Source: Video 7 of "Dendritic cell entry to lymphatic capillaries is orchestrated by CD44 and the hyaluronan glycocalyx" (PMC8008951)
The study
The authors ask what part CD44, a leukocyte receptor for the sugar polymer hyaluronan, plays in how dendritic cells interact with lymphatic endothelium. They compare dendritic cells grown from the bone marrow of CD44+/+ and CD44-/- mice.

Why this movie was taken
Dendritic cells of both genotypes, matured with LPS, were placed together on a confluent monolayer of primary mouse skin lymphatic endothelial cells and filmed live at 37 °C by spinning disc confocal microscopy. Green (CMFDA tracker dye) marks CD44+/+ dendritic cells; red (CMTPX tracker dye) marks CD44-/- dendritic cells. The gray image appears to be bright-field; no separate endothelial label is stated for this movie. The blue dot and line are a track, drawn in ImageJ, of the path of one CD44-/- cell. Single panel. The printed clock runs from 00:00 h to 01:56 h, read as hours:minutes, so about 1 min per distinct frame. Scale bar 10 µm; playback 5 frames per second.

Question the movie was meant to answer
How do dendritic cells with and without CD44 behave on a lymphatic endothelial monolayer, and do they differ?

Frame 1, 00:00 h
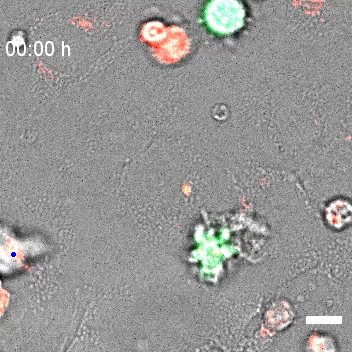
Mature dendritic cells are resting on a flat sheet of lymphatic endothelium, the barrier they must grip and cross in the body to enter lymph and reach a lymph node. LPS maturation typically raises CCR7, which senses CCL21 from the endothelium, and drives the actin-based protrusions these cells probe with. In other work, CD44 helps hold a hyaluronan coat on the dendritic cell, and endothelial LYVE-1 binds that coat. Losing CD44 might therefore weaken contact with the endothelium. Mixing both genotypes on one monolayer lets them be compared under identical conditions.

The endothelial cells are so thin that they show only as faint edges and granular patches. On them, one CMFDA-labelled CD44+/+ cell bears many blunt projections, suggesting active membrane ruffling, and abuts an irregular, largely unlabelled structure, possibly another cell. A second CD44+/+ cell is round with short spikes. Several CMTPX-labelled CD44-/- cells are also compact and round, but the tracked one has a broad, veil-like extension, so it can still protrude without CD44. Small CMTPX patches across the monolayer may be shed fragments or dye taken up by endothelium. Shape varies within both genotypes, and a single frame cannot show who is crawling or how firmly each adheres.

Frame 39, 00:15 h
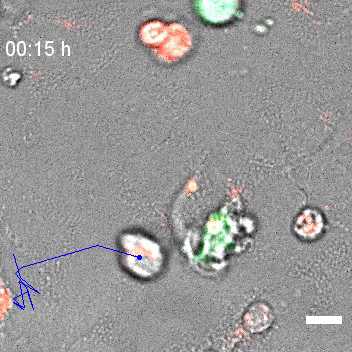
The tracked CD44-/- cell dwells on the endothelium and then makes a sudden, fast run, whereas the ruffled CD44+/+ cell stays put and spreads. For about 13 minutes the CD44-/- cell shifts back and forth beside a CMTPX-labelled neighbour, repeatedly changing shape. It then leaves, covering about 22 µm in one minute and 12 µm in the next. That is well above the 4–5 µm/min average reported for dendritic cells in skin (PMC8161367), yet midway at 00:14 the cell carries a broad, thin veil on its leading side, and small fragments elsewhere hop only about 10 µm per minute or less, in mixed directions. A rapid crawl with weak hold behind would therefore fit better than passive carriage, although fluid motion may have helped. It arrives compact and oval, its veil withdrawn.

The CD44+/+ cell barely relocates but exchanges its blunt projections for thin ruffles, then extends a long, curved, flat sheet over or possibly under the endothelium, suggesting actin-driven spreading on firm contacts. The adjoining unlabelled structure remodels with it, so it may belong to the same cell.

Genotype alone does not predict behaviour: the other CD44+/+ cell remains round, and the CD44-/- pair hardly moves.

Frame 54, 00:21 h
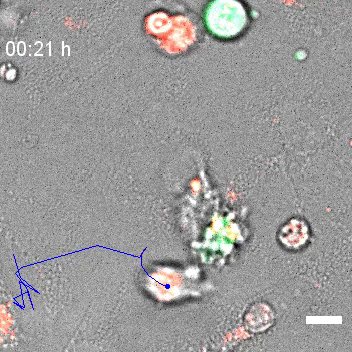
The tracked CD44-/- cell now appears to be crawling actively. After brief back-and-forth reshaping, it throws out several thin veils, then gathers them into a forked front and moves around the CD44+/+ cell with its body behind. It covers about 18 µm of path in six minutes, ending 11 µm from where it began, a pace typical of dendritic cell crawling and far slower than its earlier dash. Actin polymerization probably drives these protrusions, showing that loss of CD44 does not abolish polarization or traction. Its protrusions come close to, and may touch, the CD44+/+ cell, but a response to that neighbour is unproven.

The CD44+/+ cell remains anchored while remodelling. Fine spikes appear along its lower edge and then mostly withdraw, and its smooth curved sheet breaks into irregular ruffles. Growing CMTPX signal within it may be engulfed or overlying CD44-/- material.

Round cells of both genotypes shift a few micrometres without obvious protrusions, and a small fragment wanders farther, so passive drift still contributes to displacement here.

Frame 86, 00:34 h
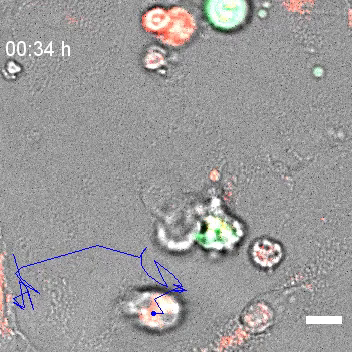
The CD44-/- tracked cell is active but not persistent. It backs off as a compact oval, returns, and at about 00:26 pushes a blunt lobe against a short process of the CD44+/+ cell in what looks like a brief contact. The gap reopens by 00:28, and thin veils then open and fold mainly along the flank turned away from that neighbour. It retreats, and by 00:34 it is only about 8 µm from where it started, after nearly 50 µm of wandering. Loss of CD44 leaves actin protrusion intact; the repeated reversals may mean its veils win little lasting grip, though ordinary probing also fits.

The labelled body of the CD44+/+ cell stays in place while the adjoining unlabelled sheet gathers, sweeps out as a long curved edge, and draws into a thick-rimmed cup. Their continued joint remodelling favours a single anchored cell.

A small, faintly CMTPX-labelled cell travels nearly 40 µm in seven minutes, then slows beside the CD44-/- pair. It stays rounded, so it was probably drifting, loosely attached.

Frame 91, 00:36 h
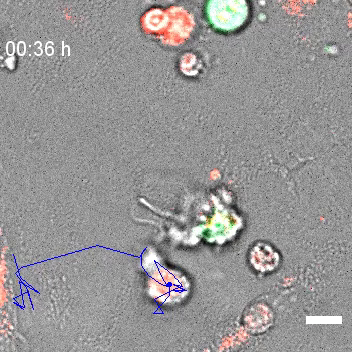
The tracked CD44-/- cell reverses again and heads back toward the CD44+/+ cell, covering about 9 µm in two minutes. It first opens veils on more than one side while its body shifts, then keeps a single thick lobe facing the neighbour as the rest rounds up. This looks like competing protrusions resolving into one front, probably through local actin polymerization with contraction elsewhere. So it can repolarize within a minute or two without CD44, but repeated turning still gains it little ground. The lobe ends close to the neighbour's sheet, without clear contact.

The CD44+/+ cell's labelled body stays in place while its cup collapses into a lumpy ridge and two long, thin processes, which persist into the second minute. They could be folded veil edges seen side-on or slender dendrites.

The faintly CMTPX-labelled cell by the CD44-/- pair barely moves, then shifts about 9 µm in a minute while still rounded, which supports weak attachment and drift.

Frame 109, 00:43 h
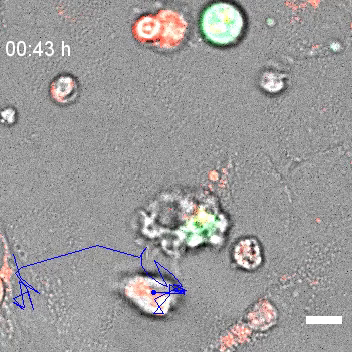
The tracked CD44-/- cell keeps repolarizing without settling on a direction. It withdraws its lobe within a minute, rounds up, throws veils from the opposite side, then curls one toward the CD44+/+ cell. That lobe is reabsorbed too, but at about 00:41 a thin process from the CD44+/+ cell appears to reach a pale veil on it, and a minute later they are apart, so any contact is brief. In the last minute the cell elongates and shifts about 8 µm the other way, ending only some 4–5 µm from where the interval began. Protrusion is vigorous but brief, consistent with weak grip, though the movie does not measure adhesion.

The CD44+/+ cell's two processes join at their tips, then fold into a ruffled rim around a thin area, so they were probably edges of one veil rather than dendrites. Its labelled body also creeps about 4 µm toward this sheet, so it is not strictly fixed.

Blurred, partly CMTPX-labelled material passes above the focal plane, and a rounded labelled cell then appears nearby. The faintly labelled cell drifts over 20 µm while staying rounded, again suggesting loose attachment.

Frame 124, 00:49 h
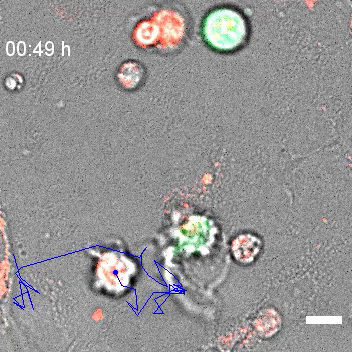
The two genotypes now contrast more clearly: the CD44+/+ cell redirects its spreading on the endothelium, while the tracked CD44-/- cell protrudes and wanders. The CD44+/+ cell gathers its ruffled rim and fans out a new thin sheet on another side, about 17 µm long by 00:49, probably by actin polymerization on firm contacts. Its labelled body shifts only some 4 µm. Some of the overlapping CMTPX signal shifts with that body while other CMTPX granules stay on the endothelium behind it, so this view cannot tell carried or engulfed material from granules that merely overlap the cell.

The CD44-/- cell throws a long, curled veil away from its neighbour, yet its body steps back as the veil extends. It then pulls the veil in, forms a broad wedge and rounds up, ending about 12 µm away after roughly 30 µm of path. That veil apparently won little traction, though the movie does not measure grip.

Small rounded cells drift together in a largely different direction, so the tracked cell's motion is probably self-driven.

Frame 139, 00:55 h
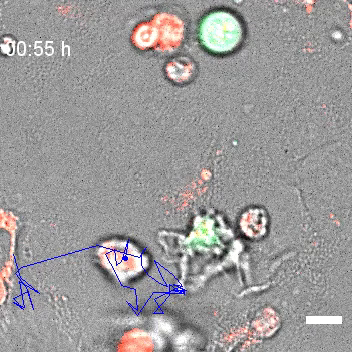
The CD44+/+ cell now branches out over the endothelium. From 00:50 it sends a thin, curved process toward the tracked CD44-/- cell, nearly touching it by 00:54, then folds it into an angular veil. Meanwhile its fan-shaped sheet collapses into thick ridges, and new slender branches reach the other way, past a round CD44-/- cell. Its labelled body shifts only about 3 µm, so it is probably probing from anchored contacts by actin-driven protrusion.

Much of the CMTPX material over this cell stays behind as granules on the endothelium by 00:55, so much of it was merely overlapping; the little that still coincides with the body could be carried or engulfed.

The tracked CD44-/- cell rounds, elongates and reverses, gaining about 5 µm from roughly 27 µm of path. A rounded, faintly labelled cell, a CMTPX fragment and an out-of-focus cluster above the monolayer drift together in one direction, so fluid motion continues, but its reshaping and reversals look mainly self-driven.

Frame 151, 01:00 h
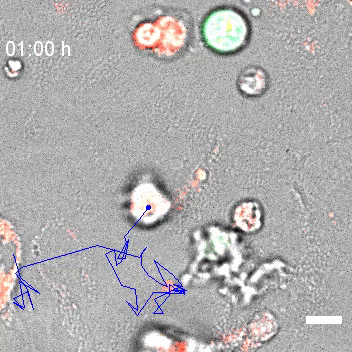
The tracked CD44-/- cell now holds a direction for several minutes. From 00:56 it opens veils first on its trailing side, then toward its direction of travel, and covers about 19 µm of path for 15 µm gained before rounding up beside the CMTPX granules. A faintly labelled round cell meanwhile slides about 20 µm, steadily and still rounded, in a clearly different direction. The tracked cell's run is therefore probably actin-driven crawling, although drift may add to it. My earlier link between its reversals and weak grip now looks less secure: without CD44, this cell can sometimes gain ground.

The CD44+/+ cell folds in the angular veil once nearest its departing neighbour, while branches on the opposite side lengthen, kink and thicken. Its body creeps only 3–4 µm that way. One process keeps its tip nearly fixed for all five minutes, perhaps a stable adhesion to the endothelium that anchors the cell while other protrusions turn over.

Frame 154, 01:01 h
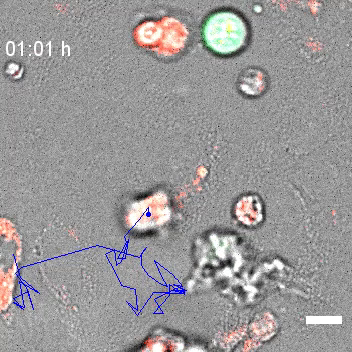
The CD44+/+ cell abruptly loses its CMFDA signal while it keeps remodelling. At 01:01 its labelled body has only about a seventh of the signal it had at 00:59, whereas the round CD44+/+ cell is unchanged. Dye leaking through a damaged membrane, the labelled part leaving the focal plane, or separation from an unlabelled partner could each explain this; bleaching alone would not spare the other cell. The body becomes lumpy but holds its place. The arched far branch shortens and thickens, and faint, fine processes now extend beyond it, either new actin-driven probes or threads left on retained contacts. The process on its opposite side still ends within about 2 µm of its earlier tip, consistent with anchorage. The round CD44-/- neighbour shifts 1–2 µm away, opening a gap and showing no lasting attachment between them.

The tracked CD44-/- cell stops its run and reshapes almost on the spot. Its body steps back only about 2 µm while the rounded, tapered form widens into a blunt, two-lobed block with no clear front, so it has probably lost its single leading edge and is pushing out on opposite sides. One minute is too short to tell a pause from another reversal.

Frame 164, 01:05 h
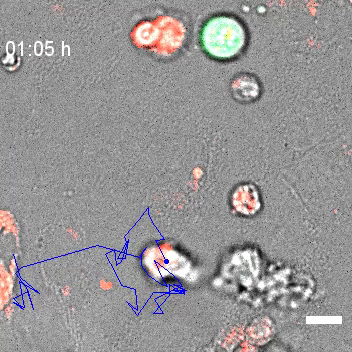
The tracked CD44-/- cell has reversed its run and is crawling back toward the CD44+/+ cell, so the pause at 01:01 was a repolarization. It rounds up, puts out a small protrusion on that side, spreads several veils during a brief sideways step, then gathers into a tapered oval pointing at its neighbour by 01:05. It gains about 14 µm from 17 µm of path, with no clear contact. A nearby CMTPX fragment drifts in another direction, so this return is probably driven mainly by actin and contraction.

The CD44+/+ cell shifts its main body about 7 µm the other way. Its near-side process, which I called a stable anchor, retracts by a similar distance, so that adhesion was temporary. Meanwhile its arched far branch fills out into a ruffled, beaded sheet. New attachment there with release behind would produce such crawling, though active avoidance of the approaching cell is unproven. Its CMFDA signal is gone by 01:02 and does not return although the cell stays in view and keeps moving, so thinning or focus is an unlikely full explanation; from here I follow it as the CD44+/+ cell only by continuity of shape.

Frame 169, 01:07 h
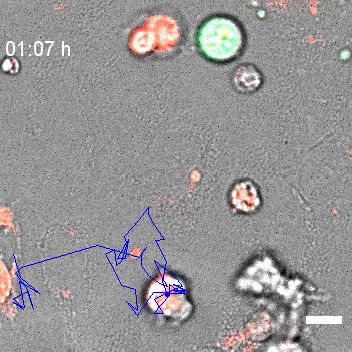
The tracked CD44-/- cell abandons its return toward the CD44+/+ cell and repolarizes again. By 01:06 its tapered oval has opened into a broad, notched form with a thin curved veil on one flank. The body then follows that side and rounds up with one lobe still protruding there, moving about 9 µm in two minutes, roughly sideways to its neighbour. A CMTPX fragment drifts some 12 µm in nearly the opposite direction, so this step is probably actin-driven crawling against any local flow, which means some veils do win traction without CD44.

The CD44+/+ cell draws its near edge away by about 6 µm as its body compacts into a wedge, widening the gap between the cells to roughly 11 µm. Its ruffled far sheet gathers into thick ridges, leaving fine straight processes and a faint veil that reaches toward a CMTPX-labelled cluster. Rear contraction with new protrusion ahead would explain this. The retreat continues even as the tracked cell turns aside, so active avoidance remains unproven.

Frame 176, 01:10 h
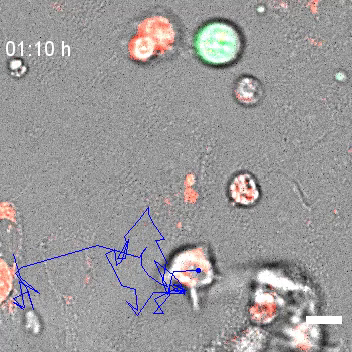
The tracked CD44-/- cell turns back toward the CD44+/+ cell once more, in bursts. It moves about 6 µm by 01:08 as its thick lobe is replaced by one on the opposite side, nearly stalls for a minute while several small lobes form, then steps about 7 µm toward its neighbour. By 01:10 it is compact and angular, with a straight process about 6 µm long, possibly a new protrusion, a folded veil edge or a thread held by an old contact. Round cells shift only 1–4 µm in differing directions, so this is probably self-driven repolarization.

The CD44+/+ cell gathers its triangular ruffles into a thick, straight ridge and pulls its near edge back a few micrometres, consistent with local contraction. A faint, out-of-focus film then reaches toward the tracked cell, perhaps a thin veil; contact is unproven. The flat, oval CMTPX-speckled cell that has lain nearby is displaced: by 01:08 it shifts about 4 µm up against the ridge, leaving its trail of granules on the endothelium, then rounds up and brightens by 01:10. Contact with the contracting cell may have pulled it loose, or it may have rounded by itself; engulfment cannot be judged from this view.

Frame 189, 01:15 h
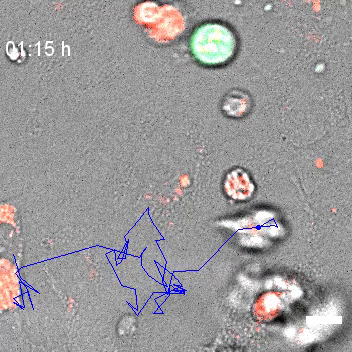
The tracked CD44-/- cell dashes past its CD44+/+ neighbour, then holds well enough to stay put and reshape. It covers about 16 µm in the first minute and 10 µm in the second, losing its straight process as it passes close against the round CD44-/- cell. A CMTPX fragment drifts broadly the same way at about 7–9 µm per minute, but the faintly labelled cell moves only about 1 µm and the round CD44-/- cell hardly shifts. The dash is therefore probably crawling, perhaps with some help from flow. From 01:12 the fragment keeps drifting while the tracked cell nearly stalls, broadens into several lobes and, by 01:15, steps back 4–5 µm with a pointed process toward where it came from. That process may be a new front or a stretched rear contact.

The faint film on the CD44+/+ cell thickens into a curved ridge after the tracked cell has left, supporting a veil of its own, then softens into lobes. On its opposite side round, refractile bodies press in from the edge of view, at least one bearing CMTPX, so these are probably separate cells. The rounded CMTPX cell stays lodged against it, still without proof of engulfment.

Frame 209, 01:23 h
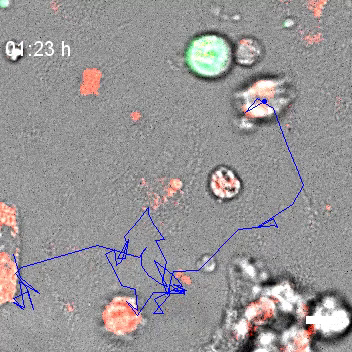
The tracked CD44-/- cell makes its longest directed run yet, though its grip probably remains partial. It reshapes in place until 01:16, then covers about 40 µm in four minutes. Around 01:18 it looks blurred and broad, as if partly lifted from the endothelium, and then carries parallel veils. The faintly labelled round cell moves some 14 µm alongside just ahead of it, so shared flow or pushing could add to actin-driven crawling. From 01:20 the tracked cell nearly stops, reversing twice within about 6–10 µm. Drift affects others too: a round CD44-/- cell slides in and the CD44-/- pair leaves view, while another round CD44-/- cell and the round CD44+/+ cell shift only 3–4 µm.

The large CD44+/+ cell stays in place, throwing thin sheets toward the vacated area. One becomes a double-edged loop, probably a folded veil, then collapses into thick ridges. Beside it one body is now clearly round, refractile and free of tracker dye, and another carries CMTPX, so it is crowded by separate cells.

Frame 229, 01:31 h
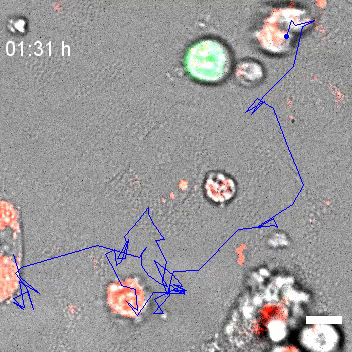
The tracked CD44-/- cell makes another fast run and then reverses. At 01:24 it steps back about 5 µm with angular lobes, one facing the round CD44+/+ cell, then covers some 25 µm from 01:25 to 01:27, stretched at 01:26 with a pointed process ahead. From 01:28 it slows, broadens into several veils and turns back 10–11 µm. A CMTPX fragment and a small refractile cell drift the opposite way during that return, so the reversal is probably self-driven; the run, partly along their drift, may have been assisted.

The faintly labelled cell stops travelling and instead shifts around the edge of the round CD44+/+ cell, suggesting a loose cell-cell contact.

The large CD44+/+ cell folds its sheets into ridges and creeps only a few micrometres. Its unlabelled neighbour throws up spikes at 01:26 then rounds again, supporting a separate, living cell. The CMTPX signal concentrates beside a new bright round body; compaction or focus could explain this, and engulfment remains unproven.

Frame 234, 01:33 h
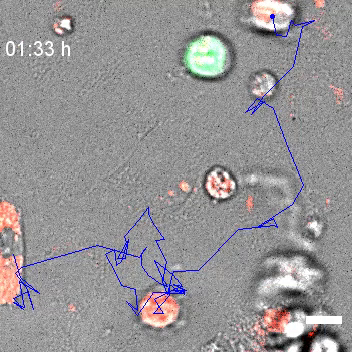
The large CD44+/+ cell gathers its ruffled sheet into thick ridges and sends out a new thin veil on that side. Faint film segments appear at 01:32, and by 01:33 a curved, out-of-focus edge arcs some 20–25 µm, ending near the round CD44-/- cell without clear contact. Rapid actin-driven spreading would fit, with the veil partly above the endothelium, though a floating film or cell cannot be excluded. The concentrated CMTPX signal becomes paler and the bright round body shifts about 5 µm, so the earlier concentration gives no support for engulfment.

The tracked CD44-/- cell continues its turn, covering about 3 µm and then 5 µm while its lobes draw into a compact oval. A CMTPX fragment moves broadly the same way in the second minute, so drift may contribute. Another CD44-/- cell travels roughly 12 µm in a different direction while still round, suggesting rolling or loose attachment. The faintly labelled cell separates from the round CD44+/+ cell, so their contact was brief.

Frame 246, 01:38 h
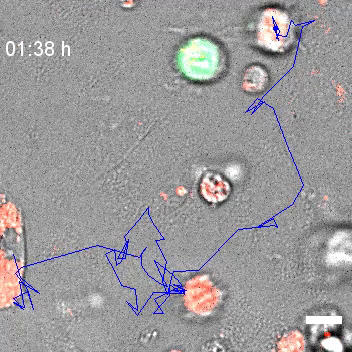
The large CD44+/+ cell gives up the site it has held and moves about 15 µm, mostly by 01:35, until it lies partly out of view. Its arched film shifts with the body and is gone by 01:36, so that veil was probably its own, then pulled in. Release of its contacts would allow this. However, the cell looks smeared and out of focus, and a CMTPX fragment travels broadly the same way at roughly 10 µm per minute, so crawling cannot be separated from being carried. My picture of lasting firm anchorage was too strong. The rounded CMTPX body stays behind as a distinct cell, which argues against the engulfment I considered.

The tracked CD44-/- cell now holds its place: it steps about 4 µm, nearly stalls while lobes come and go, then reverses 3 µm and becomes compact. It resists the drift, so it has some grip without CD44. Another round CD44-/- cell travels about 12 µm while its rim roughens, perhaps beginning to ruffle.

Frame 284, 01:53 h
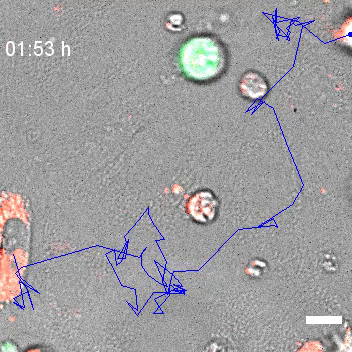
The endothelium holds these cells unevenly, and drift now exposes the loosest. The tracked CD44-/- cell reverses repeatedly within a patch of about 14 µm until 01:50, briefly trailing layered veils at 01:40. It then covers roughly 15 µm and reaches the edge of view. Small refractile cells drift broadly that way too, so the exit was probably crawling assisted by flow.

The round CD44-/- cell first moves about 2 µm per minute with angular lobes, supporting my guess that it was ruffling. From 01:48 it speeds up to 4–8 µm per minute, and to about 14 µm in its last visible minute, as it blurs and rounds along the drifting cells' course; it is gone by 01:53. It probably lost its hold and was carried off or lifted, though a focus change is possible.

The round CD44+/+ cell shifts only about 2 µm, but large CD44-/- cells farther away also stay, so this is no clean genotype difference. The large CD44+/+ cell can no longer be followed reliably.

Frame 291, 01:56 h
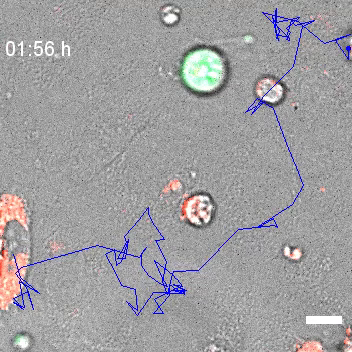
The tracked CD44-/- cell still holds and reshapes on the endothelium as the movie ends. My earlier "exit" was premature: it turns back about 4 µm into view by 01:54, steps some 6 µm sideways by 01:55 and trails a tapered process toward the monolayer it just crossed. That process may be a rear contact under tension or a new protrusion. It then shifts another 3 µm and is mostly out of view.

A small CMTPX-labelled fragment drifts about 11 µm and the faintly labelled round cell 4–5 µm, in different directions, so the tracked cell's turn is probably self-driven. A small CMFDA-labelled body moves roughly 8 µm in the last minute with a faint thread extending toward the round CD44+/+ cell, perhaps a tether.

The round CD44+/+ cell shifts about 3 µm, while the spread CD44-/- cell at the edge barely moves. CD44 is thus dispensable here for protrusion and intermittent crawling; a consistent genotype difference in grip needs more cells.

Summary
Mature dendritic cells explore lymphatic endothelium by extending and retracting veils, probably through actin polymerization, while fluid drift tests how well they are held. The tracked CD44-/- cell alternates local reshaping with runs. It dwells until about 00:13, dashes roughly 34 µm in two minutes behind a leading veil, reverses repeatedly beside a CD44+/+ cell, then runs again at 01:10–01:12, 01:16–01:20 and 01:25–01:27. By 01:56 it lies about 110 µm from its start after some 550 µm of path. That averages near 5 µm/min, close to the 4–5 µm/min reported for dendritic cells in skin (PMC8161367), but with little persistence. Its reversals against drifting debris suggest self-driven movement, although flow may have helped the fastest runs.

The large CD44+/+ cell spreads ruffles, processes and sheets for most of the movie, creeping slowly and sometimes retracting contacts. It loses its CMFDA signal between 00:59 and 01:02 yet keeps remodelling. It moves about 15 µm at 01:33–01:38, mostly leaving view, so its hold is not permanent. The other CD44+/+ cell never spreads but creeps about 15 µm in all. Among CD44-/- cells, some drift or leave, a mottled round one ends nearly 40 µm from where it entered view without spreading, and large ones stay. The endothelial sheet shows no obvious opening.

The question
The movie answers this partly. Both genotypes sit on the endothelium and form protrusions, so CD44 is not required for veils, repolarization or intermittent crawling; the tracked cell's path at 00:43, 01:23 and 01:56 shows this. The clearest contrast is between it and the large CD44+/+ cell, which spreads and stays more local at 00:43 and 01:05. That fits CD44 strengthening adhesion. However, the round CD44+/+ cell stays in view without spreading, some CD44-/- cells remain, drift confounds displacement, and after 01:02 the large cell's genotype rests on continuity of shape alone. With two main CD44+/+ cells, one track and no adhesion measurement, a consistent genotype difference is not established. No transmigration was seen.

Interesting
1. The tracked cell switches between dwelling and running. CD44 loss might permit faster detachment and re-engagement, or flow might supply the runs. A leading veil at 00:14 and loose cells that lag behind it at 01:10–01:12 favour crawling. I am confident of the pattern, unsure of the cause. Track many cells of both genotypes with beads reporting flow, with and without actin inhibition or hyaluronidase.

2. CMFDA signal in the large ruffling cell falls to about a third by 00:29, changes little until 00:59, then vanishes within three minutes while the round CD44+/+ cell stays bright. Dye leak through a damaged membrane, loss of the labelled part from focus or separation from an unlabelled partner could explain this; bleaching would not spare the other cell. I am confident of the loss, unsure of the cause. Use z-stacks, a stable genetic label and a viability dye.

3. CMTPX granules persist on the monolayer, and a flat CMTPX-speckled cell leaves its granule trail behind when it is displaced against the ruffling cell at 01:07–01:10. Another CMTPX cell at the edge spreads around an oval dye-poor area resembling a nucleus. Granules could be dendritic cell remnants or endothelial uptake, and the edge cell might be dye-bearing endothelium. Confidence is low. Test with endothelial markers, membrane-labelled dendritic cells and confocal sections.

